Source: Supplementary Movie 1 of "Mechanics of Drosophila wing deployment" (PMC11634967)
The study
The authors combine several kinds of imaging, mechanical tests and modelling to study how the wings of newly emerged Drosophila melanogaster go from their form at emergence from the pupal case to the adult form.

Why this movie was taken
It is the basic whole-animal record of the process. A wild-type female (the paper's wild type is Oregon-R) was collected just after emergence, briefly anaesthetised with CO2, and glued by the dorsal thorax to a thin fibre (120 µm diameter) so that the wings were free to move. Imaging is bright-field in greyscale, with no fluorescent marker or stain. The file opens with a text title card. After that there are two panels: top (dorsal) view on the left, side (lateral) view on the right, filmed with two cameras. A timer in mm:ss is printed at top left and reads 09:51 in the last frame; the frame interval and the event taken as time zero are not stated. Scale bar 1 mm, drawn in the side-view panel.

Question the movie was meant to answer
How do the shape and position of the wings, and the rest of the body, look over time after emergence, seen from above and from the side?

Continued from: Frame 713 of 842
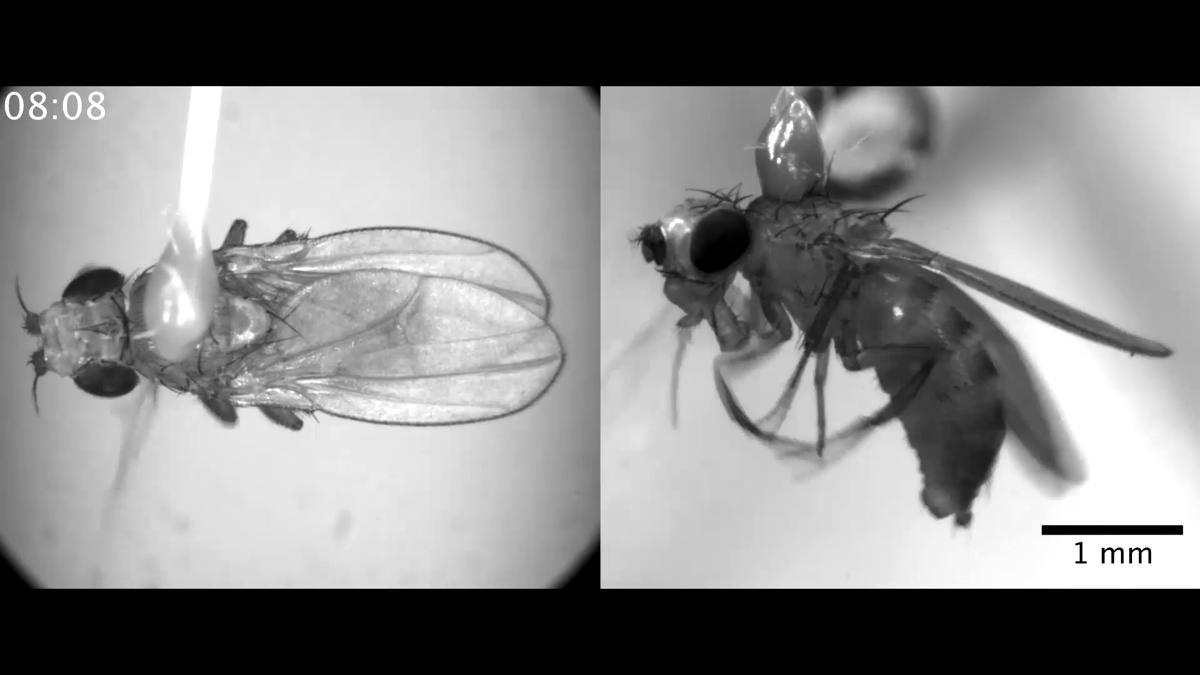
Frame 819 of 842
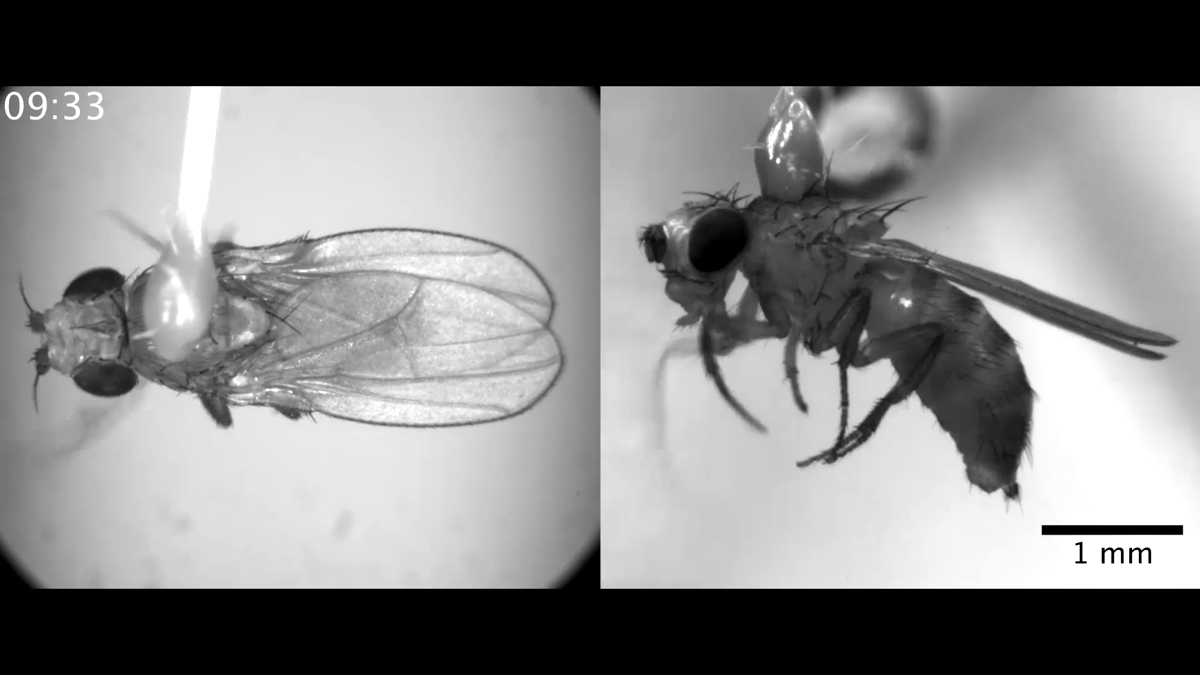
The fly now holds both finished wings in a steady resting posture. The wing that had dropped rejoins the other within 2 s, by 08:10; the wings blur briefly once more at 08:15 to 08:16, and from 08:18 the pair stays nearly edge-on, about 20 degrees below horizontal, until 09:33. The dropped wing shows no lasting kink, so the blade probably bent elastically. Its quick return fits a brief pull by a leg or steering muscle. Reach remains about 2.2 mm and the outline and overlap from above hardly change, so visible deployment is essentially complete. From other work, clearance of the wing cells, bonding of the two sheets and cuticle hardening take one to two hours after emergence (PMC2925898), and this view cannot show whether they have begun.

The abdomen stays slanted, shorter and deeper than during deployment, with a small soft bulge at its tip, and the front of the head stays shrunken. The wings thus keep their shape after the body has lost its stretched form. Only her legs stay active: they hang, sweep, then gather with feet together beneath her by 09:33, probably rubbing, without disturbing the wings.

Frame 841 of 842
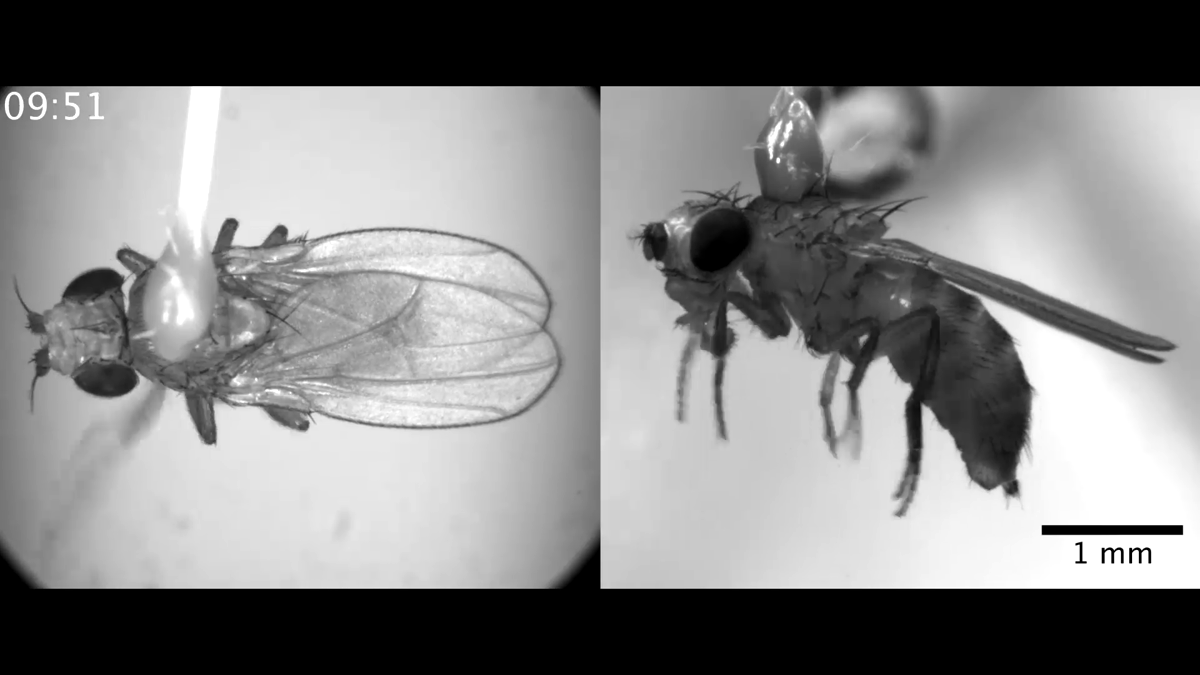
The fly keeps her deployed wings in the resting posture to the end, while only her legs stay busy. Over these 18 s the blades stay overlapped and nearly edge-on with unchanged reach, and the abdomen keeps its slant and its short, deep form with a small soft bulge at the tip. The front of the head is still shrunken and wrinkled. Because the blades hold their shape in a body that no longer looks pressurised, expansion is complete and does not visibly depend on continued squeezing, though pressure itself is not measured here.

Her leg activity comes in bouts. The legs hang almost still from 09:38 to 09:41, the middle and hind feet meet beneath her at 09:44 as they did at 09:33, and by 09:48 several legs blur in motion. The repeated convergence favours rubbing, though stepping without footing is possible.

Most unfolding and straightening happened between about 02:21 and 04:47, too fast for growth by division and consistent with hydraulic deployment of stored surface. Sheet bonding and cuticle hardening remain beyond what this movie can show.

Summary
A newly emerged fly turns a ready-made, folded wing into a flat blade. From other work, she swallows air and contracts her abdomen, driving haemolymph between the wing's two cuticle-covered sheets; this movie shows only the resulting form and movement. Until about 01:36 both wings stay packed, about 1 mm long, while the front of her head fills out. The loops first loosen at 01:38, and by 02:07 her abdomen is long and slim, her terminalia are out and her head is domed, probably under sustained pressure. From 02:21 the wings open in sudden steps, many coinciding with hind-leg strokes: the right wing jumps open by 02:47, the left by 02:58. The last obvious folds disappear by about 03:43, and the curved blades straighten mainly at 04:24 to 04:47, reaching about 2.2 mm. Afterwards wing size hardly changes. The abdomen begins shortening after 05:22, and the head dome collapses at 07:52 to 08:00, probably as pressure falls. The wings overlap over the abdomen, pitch and drop briefly, and rest steadily from 08:18 to 09:51. Sheet bonding and hardening are not resolved.

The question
The movie answers clearly for this one fly, qualitatively. The wings begin as looped, narrow packets (frames 103 and 121), open unequally into broad shells draped over the abdomen (315 and 339), smooth and round (403), straighten (471), then overlap at rest (687 and 841). The abdomen changes from mobile to persistently extended and slim with terminalia out (261 to 471), then becomes shorter and deeper (577 onward; clearest from 697 to 841), though posture contributes. The front of the head swells from creased to domed (103 to 261), brightens in patches (383 to 471) and collapses (693 to 705). Legs move throughout. The answer is partial on timing, because time zero is undefined, and on mechanism, because pressure, flow and cells are unseen. The last posture need not be the mature adult state.

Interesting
First, several opening steps coincide with hind-leg strokes across the wings (02:23, 02:28, 02:47, 03:36 to 03:41, 04:26), though the left wing's release at 02:58 shows no visible contact. Pressure may load the wings while legs free caught folds. Confidence is high for the steps, low for cause; repeat in many flies at high speed, with and without hind legs.

Second, body and head relax at different times: the abdomen starts shortening after 05:22, with wing enlargement nearly over, but the head dome lasts until about 07:52. The study links ptilinum collapse to a sudden pressure drop, so abdominal shortening may be an earlier, partial easing or fluid moving into the wings. Confidence is high for the order, moderate for the interpretation; record pressure while imaging head and abdomen together.

Third, bright rounded patches appear beneath the already domed frons from about 03:44 and merge by 05:00. Air entering tracheal sacs or swallowed bubbles could scatter light there. Confidence is moderate for the change, low for the cause; image air by X-ray, and compare flies with the mouth sealed.

